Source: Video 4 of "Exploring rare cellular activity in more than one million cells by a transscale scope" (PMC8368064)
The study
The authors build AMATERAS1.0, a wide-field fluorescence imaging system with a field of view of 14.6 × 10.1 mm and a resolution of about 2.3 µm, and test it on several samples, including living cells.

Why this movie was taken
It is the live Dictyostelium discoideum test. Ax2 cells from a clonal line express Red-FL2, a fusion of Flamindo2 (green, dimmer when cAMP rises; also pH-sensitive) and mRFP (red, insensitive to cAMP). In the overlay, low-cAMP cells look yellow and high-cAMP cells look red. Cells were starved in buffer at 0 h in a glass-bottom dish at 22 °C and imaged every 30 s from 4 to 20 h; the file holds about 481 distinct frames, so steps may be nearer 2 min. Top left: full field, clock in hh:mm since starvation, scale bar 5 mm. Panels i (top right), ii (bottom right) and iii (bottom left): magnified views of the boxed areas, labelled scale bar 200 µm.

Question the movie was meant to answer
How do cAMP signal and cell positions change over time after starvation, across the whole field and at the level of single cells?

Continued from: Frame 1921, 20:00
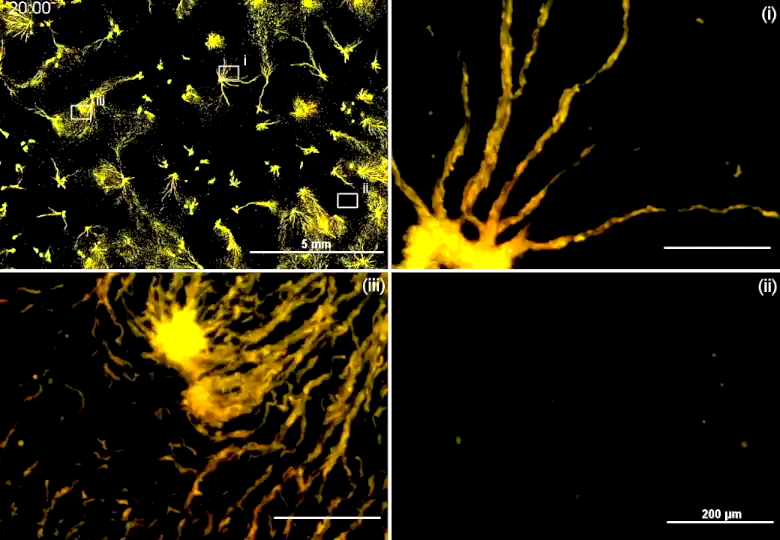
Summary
Starved Dictyostelium cells relay cAMP: each cell that senses it makes and secretes more, then adapts and crawls toward the source. At 4 h the amoebae are an even lawn with low cAMP. Shared rises begin around 6:15 to 6:45, recur about every 10 minutes by 7 h, and by 8 h half-millimetre fronts cross the field, probably because receptors and adenylyl cyclase have reached the level needed for relay. From about 7:30 to 9:30 many fronts are rotating spirals turning every nine minutes. Around 10 to 11:40 the rhythm slows to about 15 minutes and most spirals disappear.

From about 12 h waves return to a 10-minute rhythm, and by 13 to 14 h cells join streams millimetres long, probably through guidance plus head-to-tail adhesion. These territories do not last: from 14 h new centres divide them. Area i's cells change allegiance around 17:08 to 17:36, then build cables to the rival centre. Area iii's mound grows, loses its own rhythm after 16:00, then loses, regains and sheds cells. By 20 h many clumps have condensed and much ground is empty, while some groups remain fluid.

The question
The movie answers this well for groups of cells. cAMP travels as waves: about 350 µm/min at 8 to 9 h, with two-minute pulses, and roughly 150 to 200 µm/min along area i's streams after 17:30. Signalling precedes gathering by hours. From 9 h, and clearly from 11 h, cells drift against the local wave direction, and when that direction changes the drift follows: area i's cells head up at 11 h, down-left at 13 h, up at 15 h and down-left again after 17 h. The centres lead their streams by about two minutes (area iii at 14:54 to 15:58, area i after 17:30).

Single cells show cAMP and shape while sparse, but merge in streams and mounds, so individual tracks are lost there. Flamindo2's pH sensitivity, display saturation in mounds and possible bleaching limit measurement of cAMP levels. Timing is good to about two minutes.

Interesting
Streams fall apart when waves stop. Area i has no pulse from 13:56 to about 14:36 and its streams fragment; area iii's mound has none from about 16:20 to 16:45 and its streams loosen. Waves may be needed to renew polarity and adhesion, or local cells may fail first and so stop relaying. The coincidence is clear, the cause a guess. Test by restoring pulses with an optogenetic adenylyl cyclase during a gap, and by blocking relay in an intact stream.

Area iii's mound disassembles after apparent consolidation, its lower lobe becoming a loop beside outgoing chains at 20:00, while waves arrive from outside. Faster outside sources may win, as area i's change from a 10-minute to an eight-minute centre suggests, or counting factor may weaken adhesion (PMC6592521). In other work, imposed 4-minute cycles gave stable aggregates, but 6- and 8-minute cycles gave streams and aggregates that later dispersed (PMC11829771), so the slow rhythm here might explain fluid mounds. Test by driving a mound at 4 and 8 minutes.

Area ii keeps a few rounded stragglers, nearly fixed from 17:36 to 20:00. Some stragglers there still pulsed at 15:42 to 16:34, but those left show no clear rhythm. They may be damaged, or viable loners like those that resume growth when fed (PMC4184345). Test with a viability dye, a cAMP challenge and bacteria.

